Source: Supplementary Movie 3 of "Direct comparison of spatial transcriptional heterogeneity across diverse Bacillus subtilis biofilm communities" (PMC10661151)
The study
The authors compare gene expression between populations of the undomesticated strain NDmed taken from agar plates under swarming conditions, from static liquid and from shaken culture, using RNA sequencing and fluorescent reporters in living cells.

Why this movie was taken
It follows a plate inoculated under swarming conditions (in the methods, a small drop at the centre of soft 0.7% agar with defined glucose medium). Strain GM3924 carries two transcriptional reporters: Gfp (green) for hag, the flagellin gene, reporting motility, and mCherry (red) for tapA, of the tapA-tasA operon, reporting biofilm matrix. Yellow or orange is where the two colours overlap. Epifluorescence, Axio Zoom V16 binocular microscope, one image every 5 min. Three neighbouring fields, each 3.3 x 2.8 mm, are stitched side by side, so straight vertical seams and black edges come from stitching. The printed clock appears to be hours:minutes, from 00:00 to 19:40. Scale bar 500 µm. The caption does not identify the structures visible in the first frame.

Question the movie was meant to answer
Where and when are the motility and matrix reporters expressed as the bacteria grow and spread on the plate?

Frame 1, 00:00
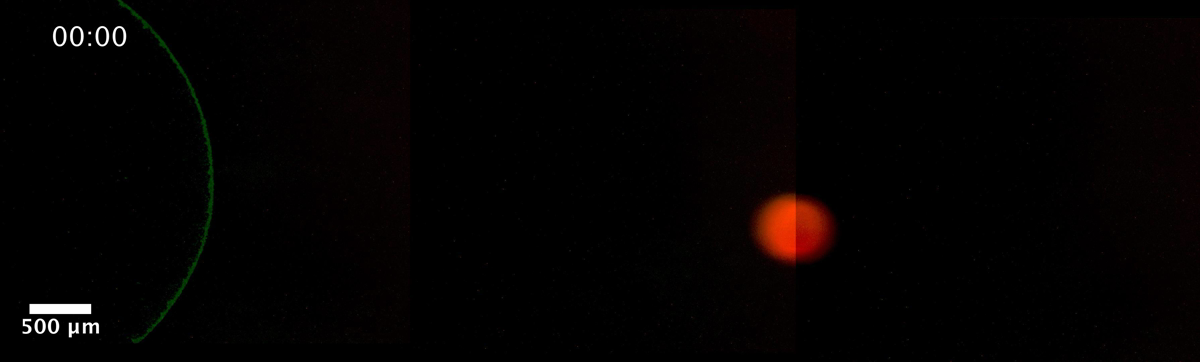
The system is a *B. subtilis* population that can either swim and swarm or settle into matrix. From other work, SigD drives hag, so motile cells build flagella, and on soft agar they secrete surfactin, which wets the surface and lets rafts of cells spread. SinR represses tapA-tasA, whose products make the TasA fibres that hold biofilm cells together. When Spo0A activity raises SinI, SinR is countered, matrix genes switch on, and SlrR with SinR shuts down hag. Genetically identical cells can therefore divide the two tasks, and the movie asks where and when each program runs as the population spreads.

At 00:00 the population has not spread. The hag reporter marks a thin arc with a radius of about 1.75 mm, most likely the edge of the inoculum drop, where drying probably concentrated cells. Its Gfp may partly be carried over from the preculture. The drop's interior and the agar beyond are nearly dark, so cells there are either too sparse or too weakly expressing to detect; the faint specks in the close-up cannot be assigned to bacteria. The smooth oval, roughly 550 µm across with signal in both channels, lies millimetres ahead of the arc before any spreading. The study's relief-contrast movie of the same plate shows a blurred dark object at that place, so this is a physical inclusion or mark, probably out of the cells' plane, and not tapA expression.

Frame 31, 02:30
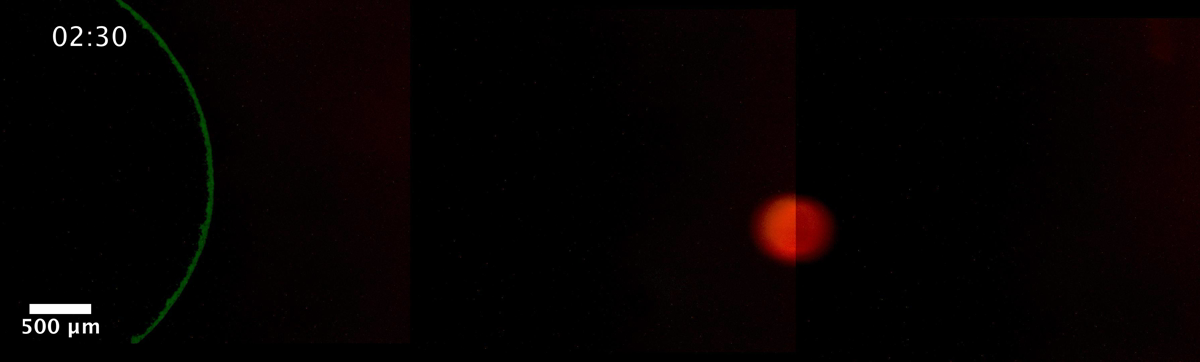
The rim cells have probably come out of lag and begun growing in place, still making flagellin. The hag signal along the arc stays faint for roughly the first 75 minutes, then climbs steadily to 02:30 and the band thickens slightly, but its outer edge does not advance. Gfp carried over from the preculture could not produce this rise, so at least part of the signal is now new synthesis. More cells, more hag transcription per cell, or both would look the same here.

Expression without spreading fits the lag known from other *B. subtilis* swarms, when cells build up density, flagella and surfactin before moving; surfactin is not visible here. The rim shows no detectable tapA signal. The weak mCherry-channel haze over the agar follows the stitched fields and lies where no population has arrived, so it is probably background. The oval keeps its shape and slowly dims, as a bleaching particle would, rather than growing like a colony.

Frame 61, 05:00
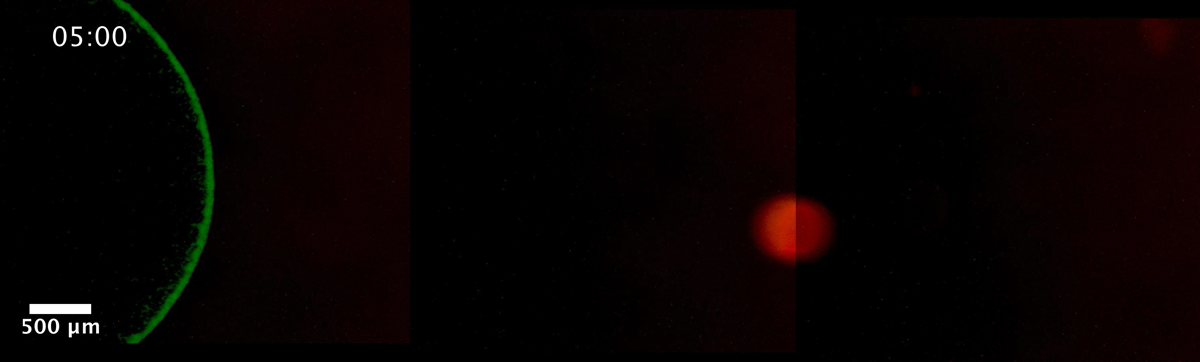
The population is still building up inside the original drop, and hag-expressing cells are now becoming visible behind the rim. The rim's hag signal keeps strengthening, and from about 03:45 a grainy fringe appears on its inner side, first along the lower arc. By 05:00 the fringe reaches roughly 100-300 µm inward and thins toward the dark centre. Its graininess suggests scattered clusters that started sparser than the rim and are growing past the detection limit; cells swimming inward, or switching hag on later, could look similar.

The outer edge has not moved, so five hours in, hag expression has still not produced spreading. Wetting has already begun: the study's relief-contrast movie of the same plate shows a faint ring, which its caption calls surfactin, outside the drop from the first hour and about 0.6 mm beyond the rim by now. A complete lack of surfactin is therefore unlikely to hold the cells back. Cell density, the amount of surfactin and water, or flagellar assembly probably still limits them.

The rim and fringe show no detectable tapA signal, so matrix expression is not evident here. A tiny mCherry-channel spot emerges around 04:00 far ahead of the population, but its isolation makes it unsafe to call tapA-expressing cells.

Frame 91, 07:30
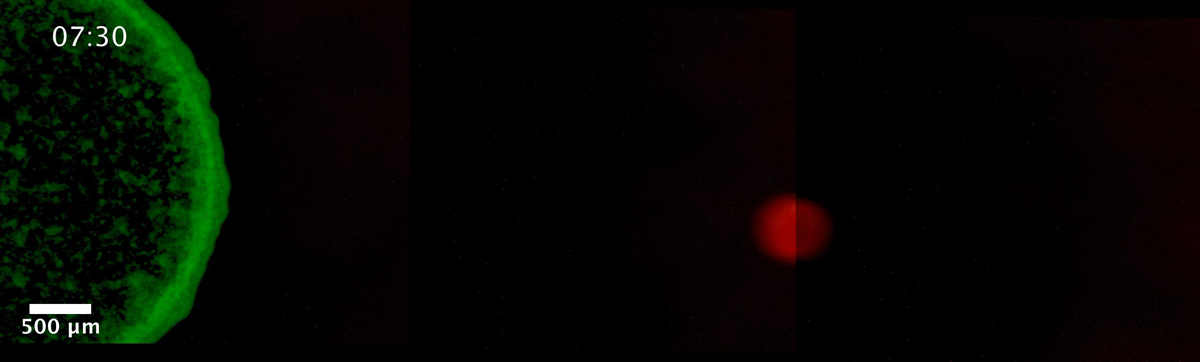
The population has begun to push beyond the inoculum edge, while hag-expressing cells fill in the drop behind it. Up to about 06:15 the rim mainly brightens and thickens; after that its outer edge creeps forward, reaching roughly 100-130 µm by 07:30, and becomes gently lobed. A dimmer skirt now lies outside the brighter old rim, probably a thinner layer of cells. At about 0.1 mm per hour, this is far slower than the millimetres per hour known for *B. subtilis* swarms, so pressure from growth could explain it, perhaps helped by early surface wetting.

Inside, individual clusters hold their positions from about 06:15 while they enlarge and start to merge. That favours growth of microcolonies in place over cells swimming inward, and shows that active hag transcription does not by itself mean the cells are dispersing.

No tapA signal is detectable in the population. The distant mCherry spot has faded, and the oval keeps dimming without growing, so neither behaves like an expanding matrix-producing colony.

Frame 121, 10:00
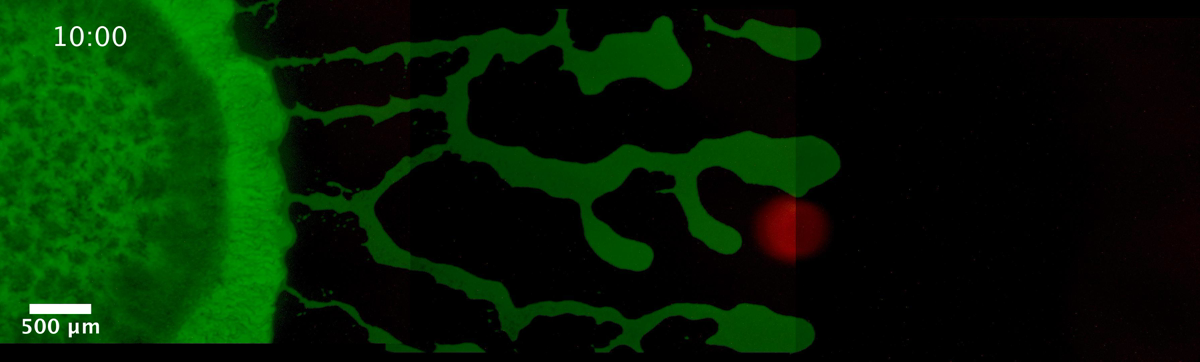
The population has started to swarm: hag-expressing cells break out as discrete buds by 07:50, and their tips then run outward at about 1.6 mm/h, rising to roughly 3 mm/h. The study's relief-contrast movie of the same plate shows its surfactin ring already about 2 mm ahead when the buds break out, after speeding up from about 0.1 to more than 1 mm/h. The cells therefore enter agar that is already wetted, and the sudden onset suggests a further threshold. In other strains, crowding raises surfactin output until water tension fails at one spot and a stream of cells escapes [PMC4616241]; that probably applies here.

Each broad bud soon becomes a wide tip on a narrow stalk, with small remnants left beside it. This suggests that cells travel in a mobile liquid film that drains forward, rather than being pushed from behind by division. Tips split, and by 10:00 some neighbouring tendrils have joined. The tendrils' even, dim hag signal fits a thin cell layer, not necessarily weaker expression per cell.

Behind them, the drop's clusters become nearly continuous, while a bright, finely wavy band about 0.5 mm wide builds outside the now dimmer old rim. Growth and outward movement could both contribute. No tapA signal is detectable in any of these zones.

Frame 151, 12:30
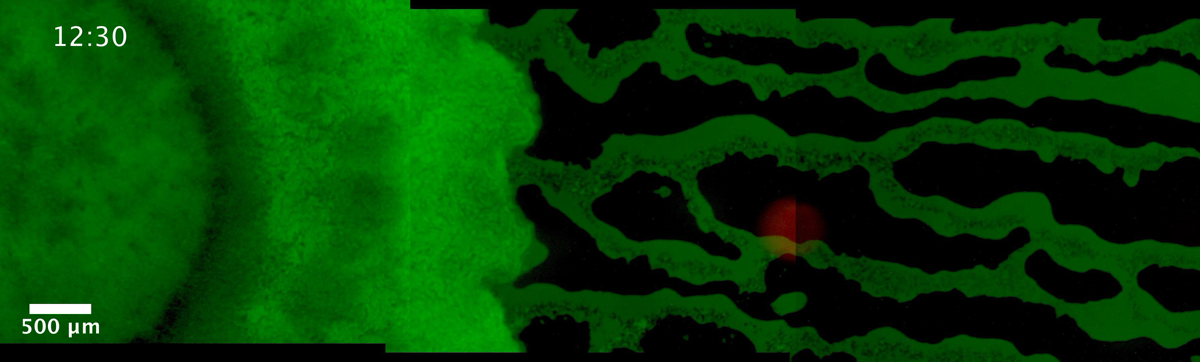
The swarm now has two fronts: fast, thin tendrils lead and a dense, hag-expressing band overruns their stalks. Tips run at about 3 mm/h and leave the field by around 11:15; behind them, tendrils widen, branch and join into a network. From about 11:40 dark mottling is clear in older tendrils, probably from uneven cell cover.

The band's edge advances at about 0.8 mm/h, widening the band from 0.5 to about 2.5 mm while it stays bright. Growth alone is unlikely to sustain that pace, so motile cells probably stream outward as they multiply. On similar synthetic medium, monolayer dendrites thicken into multilayers from their base outward [PMC5296600], which fits.

The drop's clusters blur into a smooth lawn. Its hag signal falls by about a fifth until roughly 11:20 and has mostly recovered by 12:30, so a passing loss of cells, or a change in layer height or focus, fits better than lasting hag shutdown. Only the old rim keeps dimming, becoming the darkest ring of the population; fewer cells or less hag expression could explain it.

No tapA signal is detectable in the population. Tendrils overlap the stationary oval from 10:25, so the mixed signal there is superposition, not evidence of co-expression.

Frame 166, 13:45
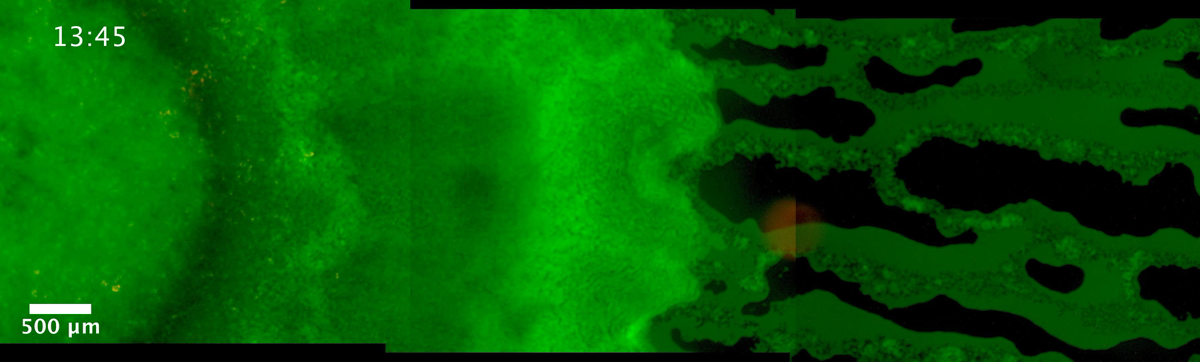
The oldest part of the population now shows its first tapA expression, while the swarm front stays hag-dominated. Small mCherry specks appear from about 13:05 just inside the original drop's edge, then strengthen and multiply, some also in the inner band. Several hold position, suggesting fixed clusters. Crowding or nutrient depletion probably raised Spo0A activity and relieved SinR repression in a minority. Overlap with the hag lawn does not show co-expression, since each speck may include many cells, and stable Gfp can outlast hag transcription.

The dense band speeds up to about 1.2 mm/h, its brightest zone moving outward while the zone it leaves dims. Curved streaks where advancing lobes meet suggest collective flow, consistent with cells streaming forward. The drop's lawn brightens well past its 10:00 level, so hag-reporting cells are still accumulating in the same region where tapA first switches on.

Ahead, tendrils widen and gaps narrow; their mottled zones gain bright hag-expressing clumps, probably cells growing where the film had thinned. No tapA signal is detectable there; the oval remains stationary.

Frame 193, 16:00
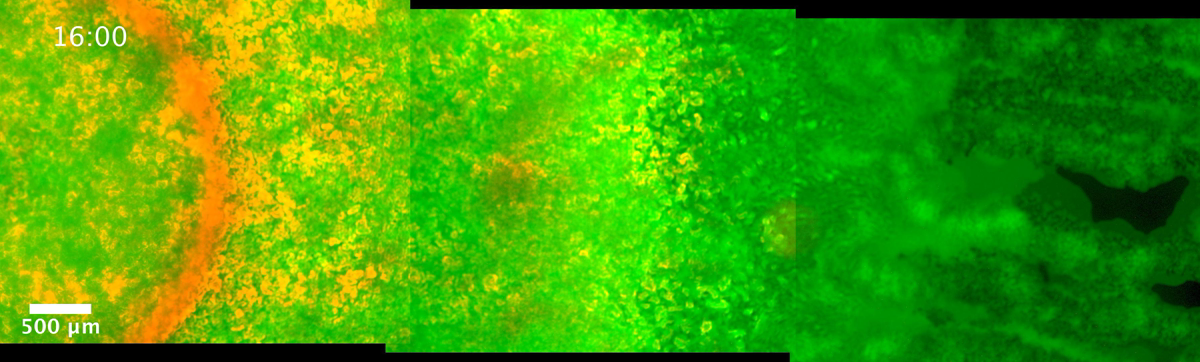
The population is now switching on matrix genes from the centre outward, while the hag-dominated edge keeps spreading. tapA signal first lines the original drop's rim as a continuous band by 14:30, exactly where hag signal had been weakest. Specks then multiply into patches across the drop and the inner swarm, and by 16:00 they reach about 4 mm beyond the rim.

At the outer limit of tapA expression, small hag-bright clumps appear first and gain mCherry signal within roughly half an hour, without moving. This favours a local switch, probably through Spo0A and SinI, over matrix producers migrating outward. The wait after the dense band's arrival shrinks from about 3.5 hours at 1.5 mm to about 2 hours at 4 mm, because the tapA limit crosses that stretch in about 45 minutes, faster than the band did. Cell age alone therefore does not set the timing; crowding or a shared cue such as nutrient depletion probably contributes, although thicker zones may also pass the detection limit sooner. The patchiness fits heterogeneous commitment. Hag signal does not fall overall, so population-wide motility shutdown is not evident, though stable Gfp could hide it.

The dense band slows to about 0.9 mm/h. Ahead, a thin hag-expressing film closes most bare gaps, and no tapA signal is detectable there.

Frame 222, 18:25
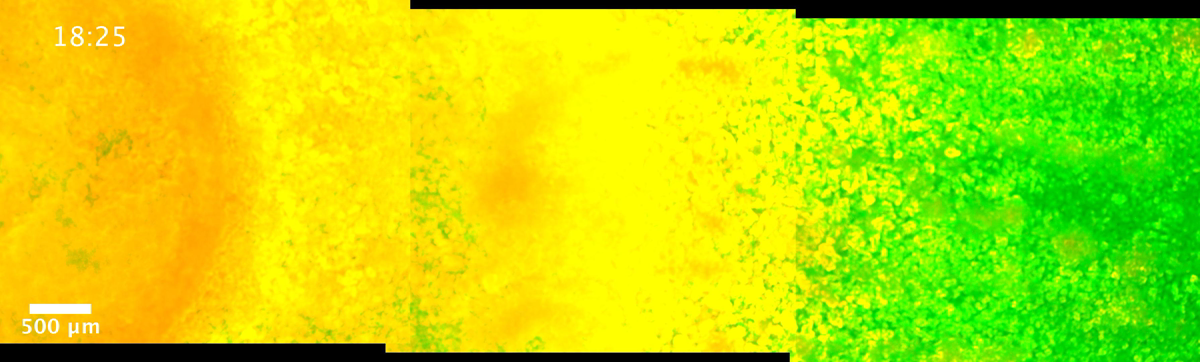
Matrix gene expression is now the rule across the drop and inner swarm, and the switch is sweeping outward behind the hag-dominated film. tapA signal changes from patches to near-continuous cover by about 17:35, though a few drop patches still show little. Between 16:30 and 16:50 the view abruptly sharpens and tapA signal looks weaker, then both revert at 16:55; this is a focus change, not expression falling and jumping back, and the rise across it is gradual.

Farther out, the film closes the last clear gaps by about 17:00, then hag-bright curled clumps appear and gain tapA signal in roughly 30-60 minutes. Repeating that order in new territory supports a local switch. From about 17:10 the limit of sparse tapA-positive clumps runs outward at about 2.5 mm/h, reaching the far edge of view, about 8 mm beyond the rim, by 18:10. Only the smoothest lanes of film still lack it. The limit has again outpaced the dense band, so a shared cue, such as nutrient depletion, may add to local age and crowding.

Hag signal persists, so the inner colour shift mainly reflects tapA rising. Near-saturated signals and stable Gfp could hide hag shutdown, and overlap cannot prove co-expression within single cells.

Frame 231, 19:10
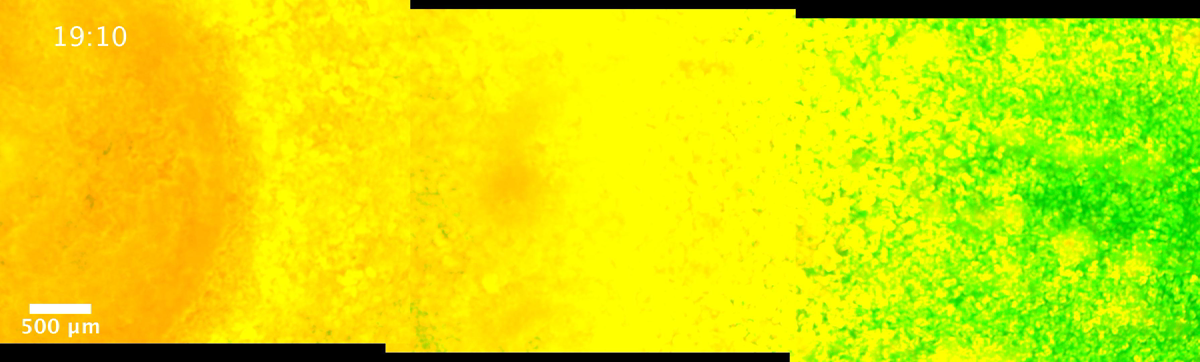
The matrix switch now becomes general in the outermost visible part of the swarm. At 7-8 mm beyond the rim, tapA was limited to scattered clumps in about a sixth of the area 45 minutes earlier; it now marks roughly two thirds. Rounded, diffuse patches roughly 200-350 µm across, with weak tapA signal at 18:25, more than double in brightness in the same places, and small clumps around them gain tapA signal too. Fixed positions again favour induction in place over migration of matrix producers. Switching at many separate sites suggests local commitment under a shared cue, perhaps nutrient depletion or crowding acting through Spo0A.

The least converted lane, a smooth hag-expressing film earlier, has filled with curled, hag-bright clumps, and some now show weak tapA signal. The order of film, clumps, then tapA therefore holds here too.

In the drop and inner swarm, most remaining low-tapA pockets have closed. The drop's hag contribution stays below that of its surroundings, but fewer cells or lower expression could explain this. Persistent hag signal may be stable Gfp and does not show that these cells still swim.

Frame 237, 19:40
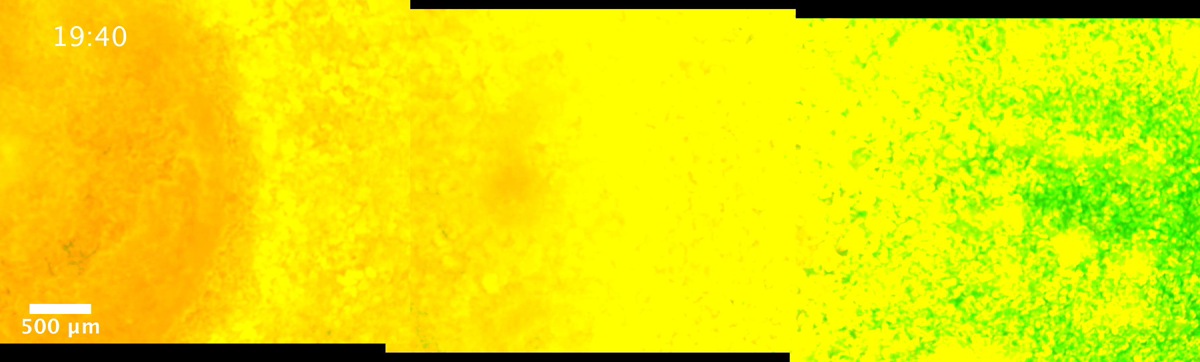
The outer swarm keeps switching on matrix genes in place, steadily over the half hour rather than as a moving front. The rounded patches hold their positions while tapA signal fills them and the clumps between them, so the hag-dominated lane shrinks to a patchy remnant at the far edge of view. This extends the local-switch reading; a shared cue such as nutrient depletion remains a guess.

Hag signal does not fall in the outer swarm as tapA rises; it creeps up toward the display ceiling, and some tapA-weighted specks in the middle swarm become evenly mixed. Stable Gfp alone would not brighten, so some cells probably still transcribe hag, or more hag-positive cells accumulate. Near-saturation hides the true ratio, and Gfp maturation could contribute.

The inner swarm changes little, while the drop's hag signal slips by a few percent, too little to call shutdown. Overall, hag expression accompanies spreading from the start, while tapA follows hours later, broadly from the centre outward, in settled cells. The movie cannot show whether single cells express both, or still swim.

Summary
*B. subtilis* cells first run a motility program, spread, then add matrix expression where they have settled. From other work, SigD drives hag, while Spo0A and SinI relieve SinR repression of tapA [PMC10134886]. At 00:00 hag signal marks only the probable inoculum edge. It strengthens until about 06:15 without spreading, while clusters inside the drop grow in place. A relief-contrast movie of the same plate shows the ring its caption calls surfactin leaving the drop within the first hour and about 2 mm ahead when buds break out by 07:50. Thin hag-expressing tendrils run outward at up to about 3 mm/h, leaving view near 11:15, and a dense band follows at 0.8-1.2 mm/h. Bare gaps close by about 17:00. tapA specks appear near the drop edge at 13:05, line the rim by 14:30, and become near-continuous across the drop and inner swarm by about 17:35. Sparse tapA clumps reach the edge of view, about 8 mm out, by 18:10; at 19:40 only a patchy hag-dominated remnant is left, and by 22:25 it too has gained tapA signal. Crowding or nutrient depletion probably triggers the switch.

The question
The movie answers where and when at population level, but only partly for cells. The hag reporter is detectable from 00:00 at the drop edge (still within about 0.15 mm of it at 07:30) and throughout the spreading population (12:30), with no detectable tapA signal until about 13:05. tapA then appears broadly from the centre outward, in patches, hours after cells arrive; 18:25 shows the inner swarm converted and the outer film hag-dominated with scattered tapA clumps, and 19:40 shows most of the outer film converted. Hag signal persists beneath; only in the drop does it slip, by roughly 5-10% from 18:30 to 22:00, which thickness or bleaching could also explain. Stable Gfp, near-saturation and low magnification mean the movie cannot show hag shutdown, co-expression in single cells, or swimming. The mixed-signal oval present at 00:00 is not expression: the relief-contrast movie shows a dark object there.

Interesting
1. Hag-bright curled clumps repeatedly form before tapA signal appears there, usually by 30-60 minutes, and stay in place. Local crowding may trigger matrix commitment, or dense clumps may simply make a weak reporter detectable. The order is fairly certain, its cause is not. Single-cell imaging with a constitutive third reporter, in wild type and a sinI mutant, would separate these.

2. The drop rim, where hag signal is weakest at 12:30, becomes the first continuous tapA band by 14:30. Cells there may have left motility early, or may simply be sparse; a dark ridge at the rim in the relief-contrast movie argues weakly against sparse cells. I am confident of the coincidence, unsure of the meaning. Short-lived Gfp and cell counts across the rim would test it.

3. The tapA limit outpaces the dense band: it crosses from 1.5 to 4 mm in about 45 minutes (14:40-15:25), so the wait after the band's arrival shrinks from about 3.5 to 2 hours, and it later runs outward at about 2.5 mm/h. A shared cue, perhaps glucose depletion, may add to local age. Confidence is moderate, since thicker zones pass the detection limit sooner; the apparent drop and jump between 16:30 and 16:55 is a focus change. Varying glucose or agar depth should shift the timing.

